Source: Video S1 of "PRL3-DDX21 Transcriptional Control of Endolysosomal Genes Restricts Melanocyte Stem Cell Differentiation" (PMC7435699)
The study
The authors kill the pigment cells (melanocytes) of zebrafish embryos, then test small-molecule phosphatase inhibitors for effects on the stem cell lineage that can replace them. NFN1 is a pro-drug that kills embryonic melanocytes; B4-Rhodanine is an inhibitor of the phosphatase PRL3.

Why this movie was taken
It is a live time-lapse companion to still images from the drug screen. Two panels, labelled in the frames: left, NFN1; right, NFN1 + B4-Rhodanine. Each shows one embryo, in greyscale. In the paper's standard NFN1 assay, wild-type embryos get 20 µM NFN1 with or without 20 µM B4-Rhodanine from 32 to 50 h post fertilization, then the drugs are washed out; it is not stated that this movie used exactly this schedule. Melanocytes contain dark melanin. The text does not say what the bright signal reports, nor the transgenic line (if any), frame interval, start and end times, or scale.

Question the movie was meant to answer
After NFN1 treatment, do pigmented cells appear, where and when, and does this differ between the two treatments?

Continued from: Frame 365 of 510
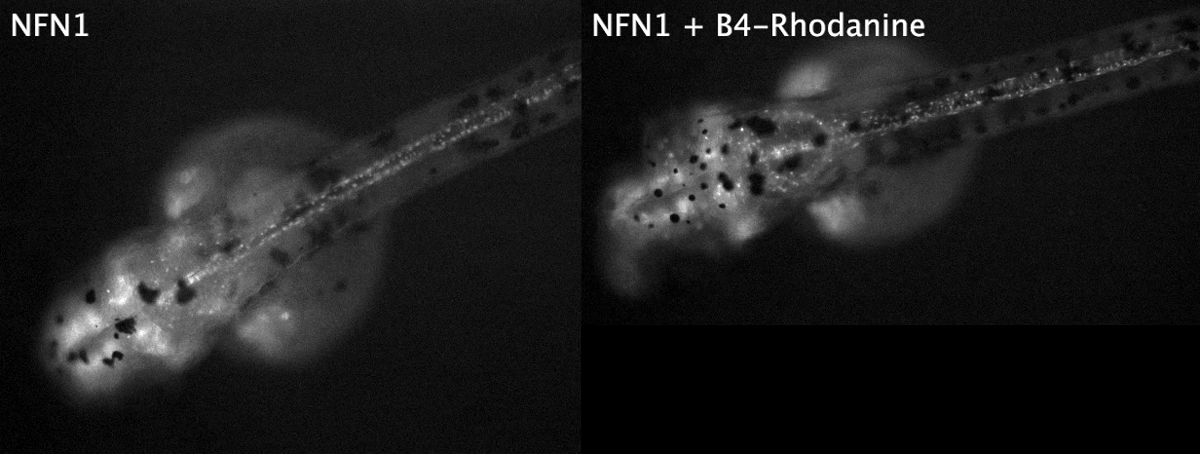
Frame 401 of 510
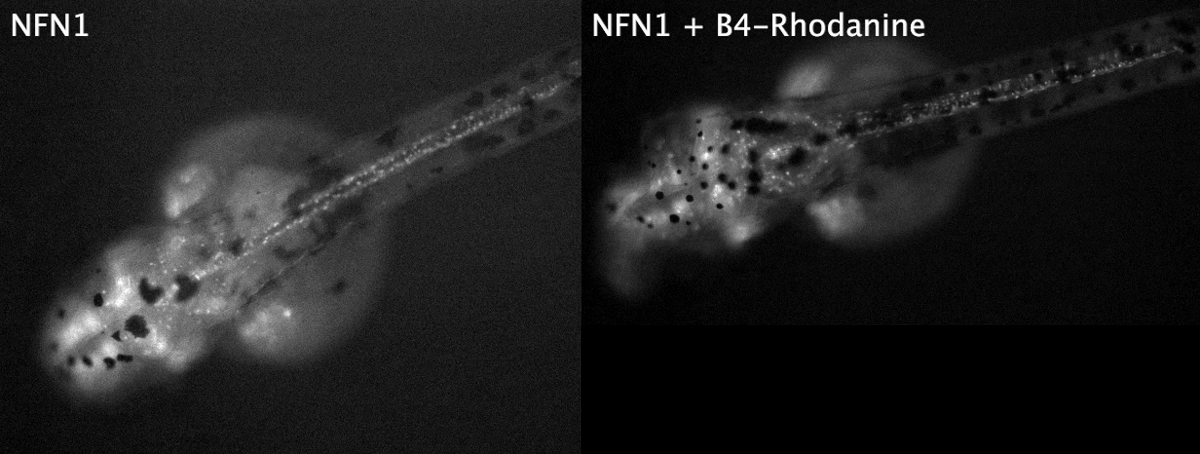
The B4-Rhodanine trunk is now building a row of melanocytes along its anterior dorsal midline. The cell behind the hindbrain broadens, and the marks between the bright rows behind it darken and extend the line backward. NFN1 keeps its midline nearly clear and instead gains broad dark bands on both flanks of the anterior trunk. In wild type a dorsal stripe of melanocytes runs along the back (PMC2699538), so the B4-Rhodanine row may be its partial restoration.

In the NFN1 head, the ragged midbrain-border cell becomes a dense, rounded body and shifts slightly backward, so the gap to the small dark body in front of it widens. The two forebrain cells that became two-bodied now form four compact spots; the pair that lay over the midline has moved onto one side. The two hindbrain cells stay broad.

Beside the anterior trunk, an NFN1 melanocyte gradually changes from a compact block into a longer, thinner cell along the body axis. The yolk spot also broadens modestly, so it is probably a living pigment cell rather than debris.

In the B4-Rhodanine hindbrain, a two-lobed patch at the front edge separates into two round bodies, a smaller pair farther forward does the same, and the longest border patch begins to narrow in the middle. Most cells farther forward stay round.

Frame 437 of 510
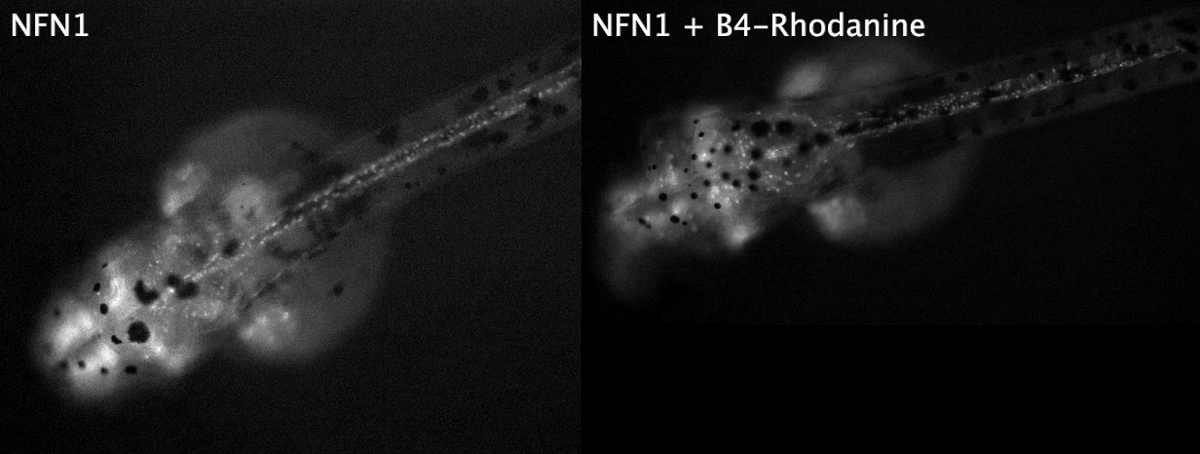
Several melanocytes now resolve into pairs of similar bodies, in both embryos. At the side of the NFN1 head, near the forebrain-midbrain border, a compact body lengthens into a dumbbell early in the interval and then becomes two smaller bodies that move slightly apart. The bridged pair over the forebrain also parts at about the same time, one body drifting backward and outward, and the total pigmented area is about the same before and after. In the B4-Rhodanine embryo, the long hindbrain-border patch splits into two round bodies of nearly equal size. Halving with pigment conserved fits division, but also two touching cells that withdraw processes; with no nuclear or membrane label the movie cannot decide, and division of pigmented melanocytes is rare in later wild-type larvae (PMC3098192). The NFN1 midbrain-border cell becomes ragged, then round.

Beside the B4-Rhodanine hindbrain midline, an elongated melanocyte shortens and shifts backward toward the midline until it nearly meets the cell at the rear of the hindbrain. Behind it, the row on the anterior dorsal midline thickens further, with no counterpart in NFN1. Several flank cells in both embryos, and the NFN1 yolk cell, look more compact, which fits melanosome aggregation or process retraction; the round form is therefore not specific to PRL3 inhibition.

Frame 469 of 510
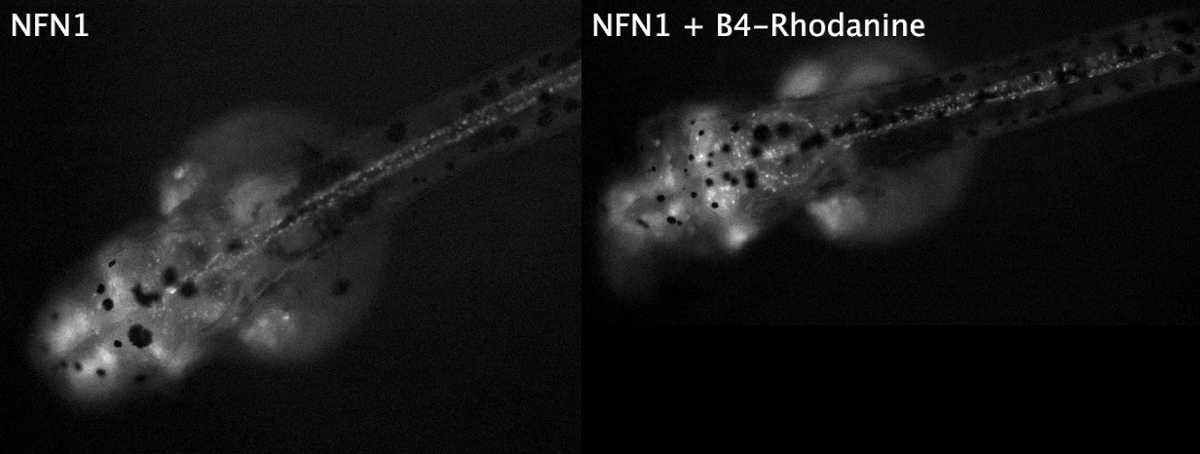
Melanocytes in the NFN1 hindbrain are now drawing apart into compact bodies. A two-lobed pigment patch beside the midline narrows at its bridge, opens a gap around mid-interval and ends as two rounded bodies of nearly equal size, whose summed area matches the patch before. Two touching melanocytes withdrawing processes or gathering melanosomes would explain this, as would one cell dividing. Contact inhibition has been proposed to space zebrafish pigment cells (PMC4853480) and may contribute. The hindbrain cell next to them stays irregular and lobed, so control still looks local. The small piece in front of the midbrain-border cell shrinks to a round dot without rejoining it, which favours a separate cell.

The two bodies at the side of the head that might have come from a division stay distinct but edge closer together, so division remains unproven. A small cell lateral to them becomes darker and longer early on, perhaps by adding or dispersing melanin. The NFN1 yolk cell broadens again, so its compaction was reversible.

In the NFN1 + B4-Rhodanine embryo, head cells stay numerous and mostly round. The hindbrain cell that had shifted backward now joins the cell at the rear of the hindbrain, and together they lead into the file of melanocytes along the anterior dorsal midline. That file persists and fills in slightly, while the NFN1 anterior midline stays nearly clear.

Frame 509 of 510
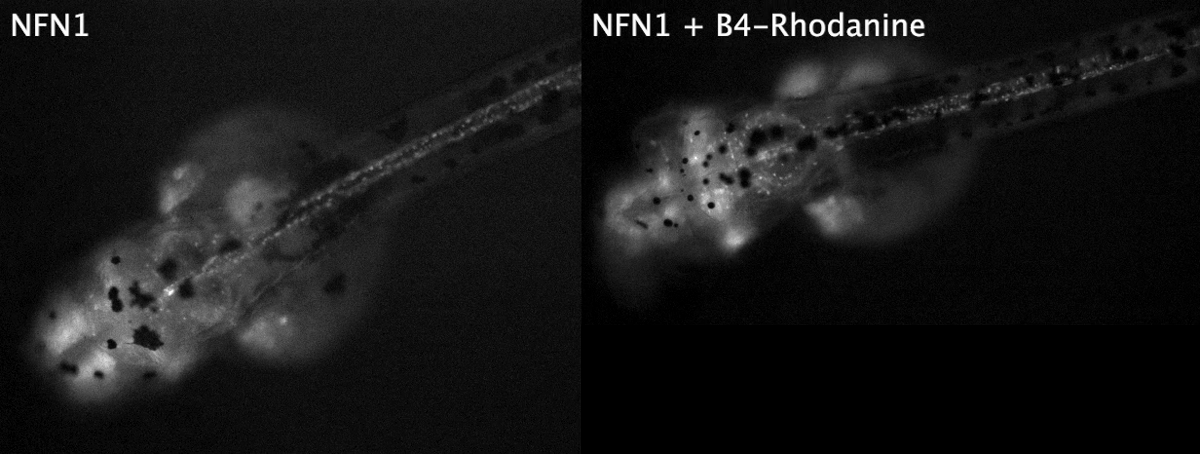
Melanocytes in the NFN1 head are re-expanding as the movie ends. The midbrain-border cell stays rounded at first, turns ragged from about mid-interval and ends star-shaped, with a thin point toward the small body in front of it. The lobed hindbrain cell also becomes more branched, and the yolk cell broadens. Melanosomes are probably dispersing into processes that are present or growing.

The two bodies at the side of the head that I thought might be division products move together and end joined as one two-lobed patch, and one forebrain pair also closes up. This weakens the case for division there and reopens the possibility that each pair is one cell, though two cells touching would look the same. The separated hindbrain pair does not rejoin.

In the NFN1 + B4-Rhodanine embryo, head cells remain more numerous and mostly round, with no clear new wave. Its anterior trunk keeps a nearly unbroken file of melanocytes along the dorsal midline, whereas NFN1 carries its anterior trunk pigment on the flanks. Neither has a continuous stripe along the whole visible trunk. The higher head count and the midline file fit enhanced replacement with PRL3 inhibition, but one embryo each cannot establish it or identify the source cells.

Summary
Melanocytes are visible here only once they contain melanin, so unpigmented precursors cannot be followed. NFN1 leaves both embryos nearly without pigment at frame 1, with only specks that could be remnants, survivors or early pigmenting cells. Melanin-bearing cells first become recognisable in the posterior trunk, from about frames 56 to 83 with B4-Rhodanine, when NFN1 alone shows one patch and fainter marks. By frame 125 both embryos are pigmenting. The heads follow: cells there accumulate between about frames 101 and 227, most numerously with B4-Rhodanine.

From about frame 227, NFN1 head cells mainly enlarge, compact and re-expand, probably by moving melanosomes and by extending or withdrawing processes; at least one migrates to the forebrain midline (frames 293 to 331). From about frame 347, several pigmented bodies in both heads resolve into similar pairs. The B4-Rhodanine trunk meanwhile keeps adding pigment: from about frame 275 a file of melanocytes builds along its anterior dorsal midline and is nearly unbroken by frame 437, while NFN1 pigments mainly the flanks. Neither embryo has a stripe along the whole visible trunk. Stem cells near dorsal root ganglia are one possible source, but no migration from them is seen. The frame interval is unknown, so these times cannot be given in hours.

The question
The movie answers partly. Pigmented cells appear after NFN1 in both treatments: in the trunk first (frames 56 to 125), then over the head (frames 101 to 227). Three differences appear with B4-Rhodanine. Trunk pigmentation is more extensive early, though the onset differs little. The head gains more bodies: about 13 against 7 at frame 227, 22 against 7 at frame 331, and 23 against 9 at frame 509. And melanocytes occupy the dorsal midline, first in the posterior trunk (from about frame 80), then in the anterior trunk, where NFN1 has almost none. Head pigmented area differs much less by the end, because NFN1 bodies are fewer but larger. Counts also include bodies that split or touch, so number and area must be compared separately. This fits enhanced replacement when PRL3 is inhibited. One embryo per treatment, unequal focus and tilt, unknown staging and no inhibitor-only control mean it does not establish the drug's effect, its target or the source cells.

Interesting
1. The B4-Rhodanine embryo rebuilds a dorsal midline file that NFN1 lacks (frames 275 to 509). In wild type the trunk dorsal stripe is typically two melanocytes wide (PMC2699538), so this may be its partial return, through more precursors, earlier differentiation or guidance to the midline. I am sure of the file in this embryo, but not of its cause; body tilt could exaggerate it posteriorly. Tracking labelled stem cells with midline counts in many embryos and in prl3 mutants would test this.

2. Several pigmented bodies become pairs of similar size, some with pigmented area conserved: NFN1 forebrain (frames 353 to 407), head side (407 to 422) and hindbrain (449 to 455), and the B4-Rhodanine hindbrain border (401 to 425). They could be divisions or touching cells separating. Some pairs rejoin, and division of pigmented cells is rare in later wild-type larvae (PMC3098192), so my confidence in division is low. A nuclear label would decide.

3. NFN1 head cells compact and re-expand repeatedly, and neighbours move in opposite directions (frames 331 to 365), while forward B4-Rhodanine cells stay mostly round as hindbrain cells broaden. Local control of melanosome transport or cell shape could explain both. I am fairly sure of the reversals, but not of the mechanism. A membrane reporter with melanin imaging, with and without melanosome-transport drugs, would separate the two.

